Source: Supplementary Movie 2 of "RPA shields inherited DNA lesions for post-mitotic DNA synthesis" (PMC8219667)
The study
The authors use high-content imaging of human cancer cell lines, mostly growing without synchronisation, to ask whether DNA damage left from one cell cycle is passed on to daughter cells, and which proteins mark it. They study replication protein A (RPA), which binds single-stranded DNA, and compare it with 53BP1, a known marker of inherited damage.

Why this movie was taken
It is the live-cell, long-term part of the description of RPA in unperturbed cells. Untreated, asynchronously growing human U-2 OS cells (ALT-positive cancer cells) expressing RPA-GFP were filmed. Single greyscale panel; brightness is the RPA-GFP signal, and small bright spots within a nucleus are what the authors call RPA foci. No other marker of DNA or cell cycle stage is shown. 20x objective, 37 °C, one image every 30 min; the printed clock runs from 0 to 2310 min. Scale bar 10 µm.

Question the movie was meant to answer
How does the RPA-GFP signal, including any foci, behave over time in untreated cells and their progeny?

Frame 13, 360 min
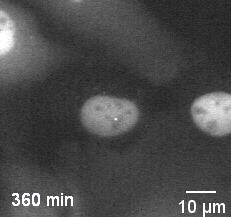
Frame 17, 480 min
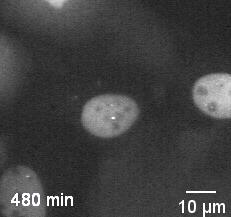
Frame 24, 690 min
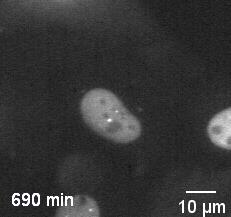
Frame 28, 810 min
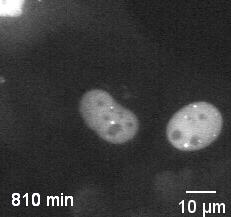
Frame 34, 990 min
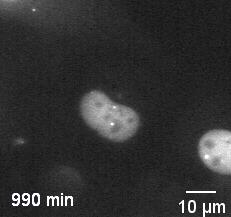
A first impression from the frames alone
One RPA focus lasts almost a whole cell cycle and stays essentially single. Frames: a compact focus beside the same dark, probably nucleolar patch is sharp from 360 min and present with brief blurs to 1950 min. It turns with the nucleus, and the cell divides by 2070 min. Established: the cell must have replicated its DNA before dividing, and inherited damage is often expected to be dealt with during the following cycle. Inference: this site was neither cleared nor visibly duplicated by S phase. It could be a stable ssDNA reservoir such as an ALT telomere cluster in a PML body, a nucleolus-adjacent rDNA lesion, or a lesion that cannot be repaired. It could also be a condensate that holds RPA with little DNA turnover. A persistent class of focus differs from a passing replication or repair intermediate.

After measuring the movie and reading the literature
RPA spot lasts nearly one cell cycle
In one untreated cancer cell, a bright spot of the DNA-protecting protein RPA was followed beside the same dark nuclear patch for about 26 hours, up to the next division; the authors already show and arrow this spot, and the movie cannot tell whether it doubled when the DNA was copied.

RPA coats single-stranded DNA, so a lasting RPA focus suggests a site where replication or repair stays unfinished. The reader saw one such focus persist through most of a cycle in one untreated U-2 OS daughter cell and stay 'essentially single'.

What cannot be tested comes first. The movie has no S-phase, telomere, PML or nucleolar marker, no z-stack and no turnover measurement. It therefore cannot say what the focus is, or whether replication failed to repair or copy it.

Persistence is seen, in one focus of one cell. Linking the spot from nuclear shape alone recovers it in 54 of 54 frames from 360 to 1950 min, at most 1.41 µm from prediction, with the next candidate at least 2.57 µm away. At 1560 min it is dim, when the second focus is also undetected, probably from defocus. It lies 0.7-1.4 µm from a dark patch in all 53 frames measured. The cell rounds up for division at about 2010 min. Before 360 min the signal is weak and intermittent, so unbroken descent from the mother is not shown.

'Single' is weak. Two spots closer than about 0.67 µm would merge, replicated sister sites often lie that close (established knowledge), and the focus is clipped in 49 of 53 frames. It looks wider horizontally, but so does the second focus, so this is mainly an imaging effect. Other measurements temper the reading: other foci outrank it in four frames, the nucleus gains up to four foci, and the distance to the second focus grows from about 3.4 to 10 µm.

In the other movie, one focus of endogenously tagged RPA70 stays the strongest peak in 23 of 23 frames for 11 h after division, in one of two daughters. This argues against a pure overexpression aggregate, but covers no full cycle.

The likeliest reading, inferred, is an ALT telomere cluster maintained or renewed through the cycle. The paper's fixed cells show G1 RPA foci with PML, and PML with TRF2, but not this spot. A condensate, an rDNA lesion and one unrepaired lesion remain open.

The main observation is already published. The paper says RPA foci 'could be followed through a complete cell cycle', and Supplementary Fig. 3d arrows this focus from 180 to 1890 min between M1 and M2. What remains is a continuity measurement and a caution about 'single'. Interest is low.

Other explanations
1. One lesion left unrepaired and uncopied through S phase: about 10%. For: continuous linking, 54 of 54 frames, then division. Against: it brightens after 360 min and new foci appear. The tests needed (S-phase marker, turnover, resolved sisters) cannot be run here.
2. RPA-GFP condensate or tag aggregate with little DNA: about 12%. For: compact, very bright, and specks outside the nucleus in f1-f12. Against: an endogenously tagged protein gives a similar lasting focus, n=1, and the paper's antibody signal overlaps the mScarlet signal. Not excluded.
3. rDNA lesion beside a nucleolus: about 10%. For: 53 of 53 frames near a dark patch. Against: no nucleolar marker.
4. Different foci replacing one another at one place: about 3%. Against: link residual at most 1.41 µm with no nearer competitor. Renewal at the same site between frames, and z, remain untested.
5. A duplicated but unresolved pair is compatible with all of these.

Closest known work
Nearest: PMC8219667 (source; opened, keyword passages and figures): same cell, same focus, same complete-cycle claim. Left as new: only the frame-by-frame linking, the position beside a dark patch, and the limits on 'single'.
PMC13713988 (opened, keyword passages): RPA foci and post-mitotic synthesis at ALT telomeres in G1 U-2 OS cells, counted in fixed cells in the passages read; no single focus followed through a cycle there.
Not opened, abstract openings only: PMC6911001, FANCM and replication stress at ALT telomeres; PMC11368244, condensates of repair proteins in ALT. Neither opening mentions cycle-long RPA tracking.

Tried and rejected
Gaussian fits for widening or splitting: clipped centres and nucleolar background made many fits broad; replaced by second moments, which show a mainly horizontal widening also present in the second focus. Integrated brightness as a doubling test: rejected, 49 of 53 frames clipped. Hand-picked track: could be circular, so it was repeated by automatic linking, with the same result plus the dim f53 spot; my earlier statement that f53 had no focus is withdrawn. Identity swap at 1020-1050 min: rejected, residual 0.29 µm. Right-hand cell of the main movie: looked at only, leaves the field and not tracked, so not counted. Literature searches found nothing nearer in the titles and openings shown.

